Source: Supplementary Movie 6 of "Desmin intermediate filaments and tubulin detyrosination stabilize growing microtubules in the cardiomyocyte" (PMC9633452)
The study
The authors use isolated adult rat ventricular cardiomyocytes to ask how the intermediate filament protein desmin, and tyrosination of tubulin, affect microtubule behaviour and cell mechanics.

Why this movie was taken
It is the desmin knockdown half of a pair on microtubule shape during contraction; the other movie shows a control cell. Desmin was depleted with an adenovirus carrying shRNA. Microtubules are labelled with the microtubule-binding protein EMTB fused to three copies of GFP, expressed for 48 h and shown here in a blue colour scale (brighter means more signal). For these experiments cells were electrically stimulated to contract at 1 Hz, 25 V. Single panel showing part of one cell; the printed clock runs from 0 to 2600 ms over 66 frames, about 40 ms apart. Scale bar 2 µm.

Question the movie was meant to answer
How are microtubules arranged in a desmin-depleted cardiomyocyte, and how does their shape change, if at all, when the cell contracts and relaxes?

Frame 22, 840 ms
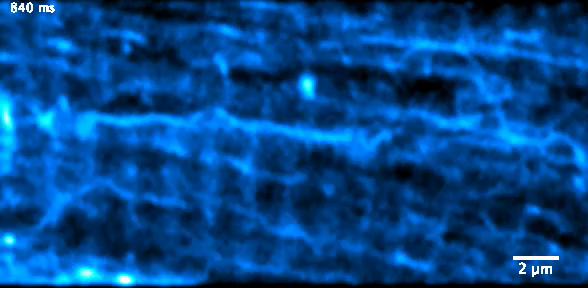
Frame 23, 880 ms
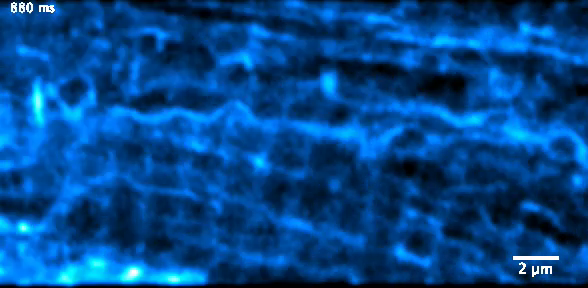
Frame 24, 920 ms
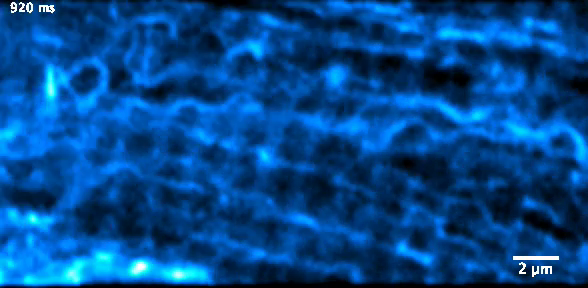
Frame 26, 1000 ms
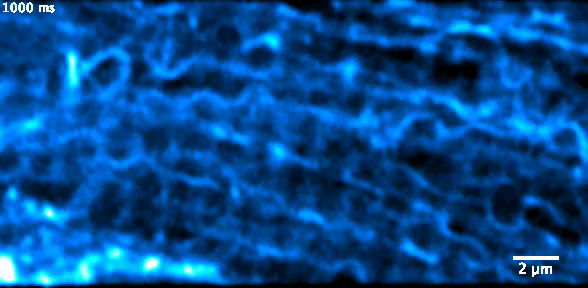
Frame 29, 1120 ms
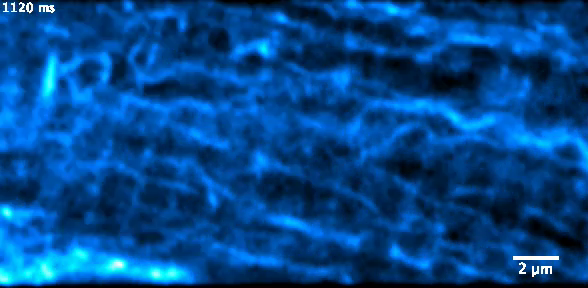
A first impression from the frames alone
The network returns along a different path: sideways motion lags axial shortening in both beats. Seen (read by eye from contact sheets): axial displacement of the loop and rod is already large at 880 ms, when the loop is still at about its resting sideways level. The sideways excursion, roughly 1 µm, develops mainly from 920 to 1040 ms. At 1120 ms the rod has returned to about its 920 ms axial position, but the loop is still about 0.4 µm further sideways. The second beat runs the same way: at 2280 ms the axial return is well past the 2120 ms position while the sideways level is about the same. The notes record sideways shifts but not this lag. Inference: widening at constant volume should follow length almost immediately, so a lag suggests delayed bending, rolling or twisting, later activation of another part of the cell, or viscoelastic coupling to the substrate or within the cytoskeleton. Desmin links myofibrils laterally, so weakened lateral coupling is possible but untested here.

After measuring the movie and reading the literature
Different return path, no consistent sideways lag
In the one desmin-depleted heart cell filmed, the microtubule network returned along a different path from the one it took while shortening, but the field-wide sideways delay held in only 1 of 2 beats, and the one control cell also followed a looped path in 2 of 2 beats, so this looks more like a whole cell swinging and shifting through focus than an effect of losing desmin, although that cause was not directly tested.

This is one cell, two beats, in a single optical plane, compared with one control cell. Z-motion, cell attachment and the cell's free end could not be examined, so the cause below is inferred.

The path difference is real in the image. I tracked 153 patches and checked each step backwards. In 2 of 2 beats the network does not retrace its path. In the first beat the left third is 0.4-0.5 µm further sideways on return at half the axial excursion, and the lag has the same sign over about two thirds of the field. The sideways rise is later than the axial rise everywhere in that beat, by 38-61 ms. That supports the reader.

The claim of a sideways lag in both beats holds in 1 of 2. In the first beat the right side already has the opposite sign. In the second, the gap is slightly positive at the left and negative elsewhere, and the field mean is -0.02 µm against +0.23 µm in the first. At both onsets the lower rows move sideways before they move axially.

The control loops too, in 2 of 2 beats, by about 0.3 µm and in the opposite sense to the first knockdown beat. Looped paths are therefore not confined to the knockdown cell. One cell against one cannot exclude a desmin effect, but nothing here points to one.

The most likely account is a whole-cell swing. In the first beat the path difference is almost entirely in-plane rotation; in the second it is a mixture of rotation and shear (hand check on the fits of). The tilt loop has the same sign in both beats. The optical section changes as well: the loop structure is absent at rest before the first beat, present after it, and vanishes again as the second begins. The patch index agrees there but is weak, ties in some frames, and was not run on the control. Some of the path difference may be different structures entering focus. Scan skew is measurable, close to a frame time from top to bottom, but does not open the loops, which survive correction.

The passages I read of the paper report buckle amplitude and wavelength at rest and peak, not paths. The figure for this experiment, S. Fig. 3, could be checked by legend only. The nearest paper opened, PMC3136939, reports similar length and width kinetics, which argues against an intrinsic widening lag. A limited search found no description of such path loops. What remains new is descriptive and of low interest.

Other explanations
1. Focus or out-of-plane motion as the sole cause (about 17%): section changes are visible but the control loops with good image match (0.95); untested in z.
2. Line-scan timing as the whole cause (about 4%): skew is real, 0.0040 per row versus 0.0035 expected, R2 0.88; but one landmark's x and y share a scan time, and loops survive row-time correction. It does distort by-eye comparison of different landmarks.
3. Viscoelastic, uneven-relaxation or late-activation effects inside the cell (about 12%): could drive the swing itself, and the mixed beat 2 deformation leaves room; not tested, and the mean sideways sign is not stable.
4. Desmin loss weakening lateral coupling (about 2%): 1 cell each, control field-mean loop as large or larger. n=1 versus 1 can neither show nor exclude a desmin effect.
5. Delayed constant-volume widening: not measured. eyy is affected by scanning, and the signal tracked is mostly field translation, not width.

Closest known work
Nearest opened: PMC3136939 (passages). Isolated cardiomyocytes at 1 Hz with 8 ms line scans; length and width deformation have similar kinetics, and width-versus-depth anisotropy is 'without hysteresis'. Same: axial versus transverse change in a contracting isolated myocyte. Differs: local deformation, not landmark paths. What is left as new: only the description of looped displacement paths in two adult myocytes. PMC3984432 (passages): single hiPSC cardiomyocyte motion split into radial and tangential parts; no out-versus-return path in the passages read. PMC7511828 (passages): motion vectors in hiPSC sheets, not single adult cells. PMC3789722 (passages): stress model of a myocyte in gel; no path loops in passages read. PMC5441927 (tried from memory as the earlier buckling paper): not in the open collection, so unchecked. PMC4043838 (abstract opening only): through-plane motion biases 2-D strain, in whole hearts.

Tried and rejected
Frame-to-frame matching with a 26 px search clipped; replaced by wider, forward-backward checked tracking. Rod as rest-to-peak landmark: it leaves the field at rest. Scan skew as whole cause: loops survive correction. Poor matching as whole cause: best-tracked 40% keep the beat 1 gap. Pure rotation as a full account: fits beat 1, not beat 2 (hand check on). Splices or repeated frames: none seen in difference traces. Calling the whole finding an artefact: withdrawn, because the loops survive correction. The sole-focus version is not excluded.

